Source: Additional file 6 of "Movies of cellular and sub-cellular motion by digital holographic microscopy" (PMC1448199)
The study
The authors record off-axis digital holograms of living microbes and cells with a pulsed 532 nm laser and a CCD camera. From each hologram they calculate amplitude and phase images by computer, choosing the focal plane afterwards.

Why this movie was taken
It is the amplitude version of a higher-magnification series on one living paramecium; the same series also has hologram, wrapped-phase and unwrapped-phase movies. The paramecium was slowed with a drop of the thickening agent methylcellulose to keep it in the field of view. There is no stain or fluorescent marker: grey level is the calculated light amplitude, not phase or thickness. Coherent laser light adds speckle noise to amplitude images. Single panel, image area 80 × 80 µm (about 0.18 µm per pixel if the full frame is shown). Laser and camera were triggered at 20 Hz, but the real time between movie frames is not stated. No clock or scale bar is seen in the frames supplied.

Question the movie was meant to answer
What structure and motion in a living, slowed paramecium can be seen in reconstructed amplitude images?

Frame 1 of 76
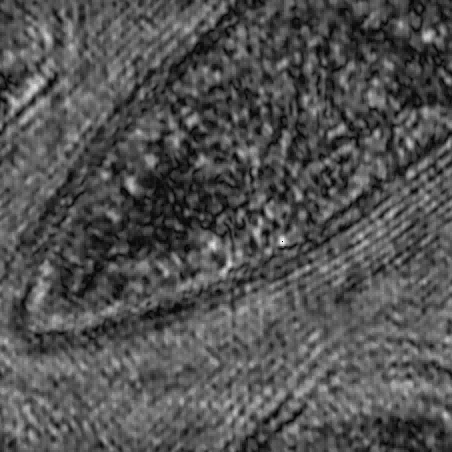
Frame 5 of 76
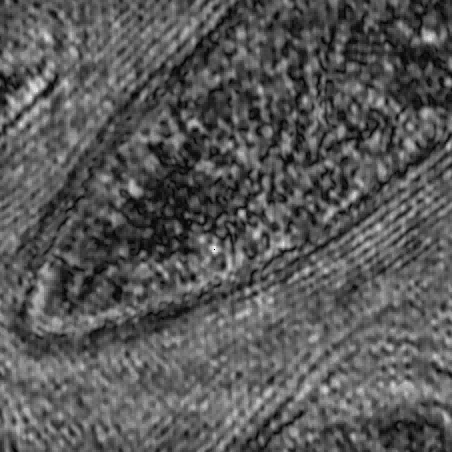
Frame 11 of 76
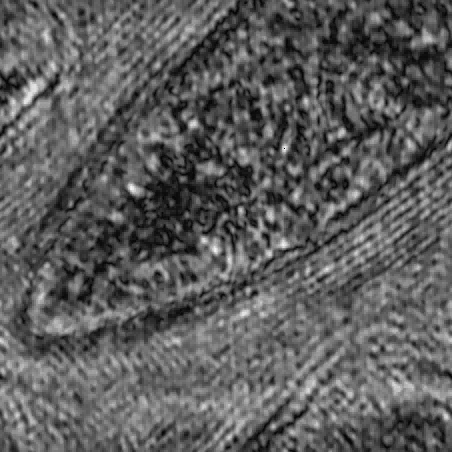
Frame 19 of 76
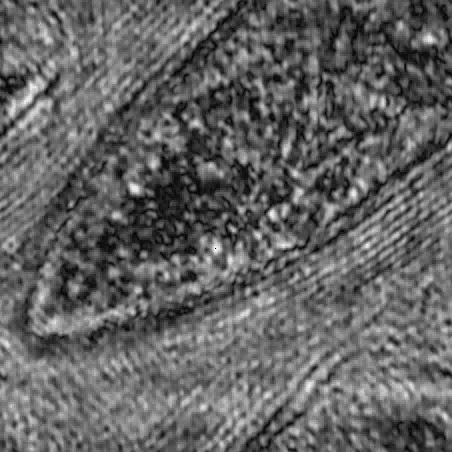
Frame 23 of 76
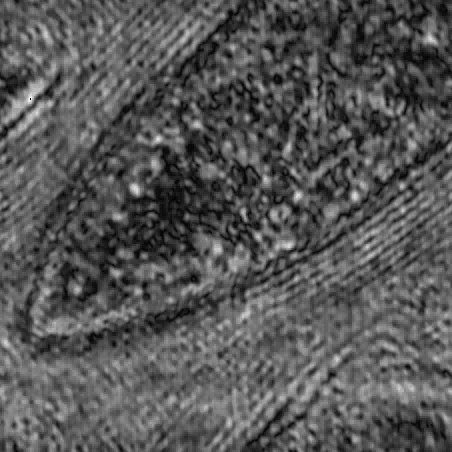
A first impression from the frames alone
A contractile vacuole probably empties almost unseen in amplitude. According to the notes, the phase version of the same holograms shows a round, weakly delaying region shrinking steadily from about 11 µm to under 5 µm, then matching the cytoplasm. The amplitude frames show no clear outline there. Established knowledge: contractile vacuoles hold dilute fluid and expel it quickly. Inference: this is a discharge, recorded without stain in a nearly stationary cell. It would also mean that the amplitude view asked about misses the cell's largest event. No pore, feeding canals or second cycle is seen, and the vacuole could have left the light path.

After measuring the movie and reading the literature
Paramecium's water pump empties; source paper reported it
In the one paramecium filmed, a round watery compartment shrinks in place and vanishes, plainly in the phase data and without a visible outline in the brightness movie; the paper already reports this as its contractile vacuole pumping out water.

Some tests cannot be run: no pore, refilling, osmotic response or true frame interval is available, and there is one event in one cell. One test was mixed: the loss does not follow a clean cube law.

A paramecium in fresh water takes up water and expels it with a contractile vacuole. The first reader suggested one such emptying here, nearly hidden in the amplitude view. The shrinkage is real, the explanation is well supported, and the paper already reports it.

I rebuilt the light field from the hologram movie; its amplitude matches this movie in six of six frames tested. Each hologram is shown twice, leaving 38 time points. Comparing each with later frames needs no spatial unwrapping and shows one round patch shrinking in place. Its diameter falls from about 10.5 µm to 8.3 µm at frame 11 and 4.1 µm at frame 15. Its phase deficit exceeds all 246 control discs inside the cell at all eight time points through frame 15, and is within noise from frame 17.

The patch delays light less than cytoplasm. A sphere model gives an index deficit of 0.021-0.024 through frame 11, as expected for dilute fluid (inference), but lower values later. Deficit against size gives slopes of 1.6 to 3.5 depending on the size measure, so a sphere is compatible, not proven. Refocusing by ±24 µm does not bring the vacuole back, and it hardly moves. This argues against escape in depth, drift and unwrapping error. Loss of fluid to the outside remains inferred.

In amplitude no outline is seen and mean brightness stays within control changes. Yet the event is measurable: the speckle texture at the site settles as the vacuole goes, by more than at any of 246 controls (0.35 against at most 0.29). So 'almost unseen' holds for the eye, while 'the amplitude view misses it' is too strong. Whether it is the cell's largest event was not tested.

The paper says that a notable phenomenon in the phase movie is the shrinking of the contractile vacuole as it pumps out water. All four figures were opened and none shows this experiment. Only the size, index and texture numbers are added here. Similar beating has been timed in Vorticella. The three other movies that show the event are versions of the same recording, and the swimming cell cannot be tested. The result is ordinary and already explained, so it scores low.

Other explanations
1) Vacuole leaves the focal plane or light path: refocusing should recover it. Over ±24 µm (nominal), the deficit at frame 17 was at most 8 and at frame 25 at most 1 rad·µm2, against 88-151 at frame 5. A larger depth move was not tested. About 1-2%.
2) Sideways movement: the fitted centre moves about 4 px (0.7 µm) horizontally and 9 px (1.6 µm) vertically over frames 1-15, and the cell itself shifts by 2-3 px then; no matching patch appears elsewhere. Under 1%.
3) Phase-unwrapping error: excluded as the main cause, since complex phase differences without spatial unwrapping show the patch. Its deepest part passes -π and wraps in the first frames, so early deficits may be underestimated. Under 1%.
4) Another organelle (e.g. food vacuole) collapsing or changing content: disfavoured by loss to noise in place and a water-like deficit, not excluded by a marker. About 1-2%.
5) Emptying into canals rather than outside: no growing deficit beside it, but the area is noisy. About 1%.

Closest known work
Nearest: PMC1448199, the source paper (opened): same recording and event, named as contractile vacuole shrinkage. Left as new: only my size and index estimates and the speckle-texture measurement in amplitude. 
PMC13731103 (passages opened): video of contractile-vacuole beating in Vorticella, systole about 0.8-1 s; same process, different ciliate, video microscopy. 
PMC13332306 (passages opened): aquaporin of the Paramecium multimicronucleatum contractile vacuole complex; same organelle, molecular question. 
PMC8703719 (searched inside): holographic phase-imaging roadmap; no match for contractile, vacuole or paramecium. 
PMC7262877 (abstract only): contractile-vacuole expulsion in Dictyostelium.

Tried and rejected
Cube-law proof of a sphere: slopes from 1.6 to 3.5 depending on how size is measured, so not claimed. Constant index after frame 11: not held by the fits. Mean amplitude as a readout: within controls. Sphere fits beyond frame 15: poor. Refilling: threshold deficit of 8.9 rad·µm2 at frame 73 lies about 5 µm away, with controls up to 9; fixed-aperture value there is 6, below the control median of 8. Side lobe near x=194, y=163 (9-16 rad·µm2 until frame 11, then about 1): could be a canal or overlap with the patch, in noisy speckle, not claimed. S8 phase values not used for sign: it shows the vacuole as a higher number, and seems mis-unwrapped at the cell rim (inference). S4 as a second case: the cell moves too much.

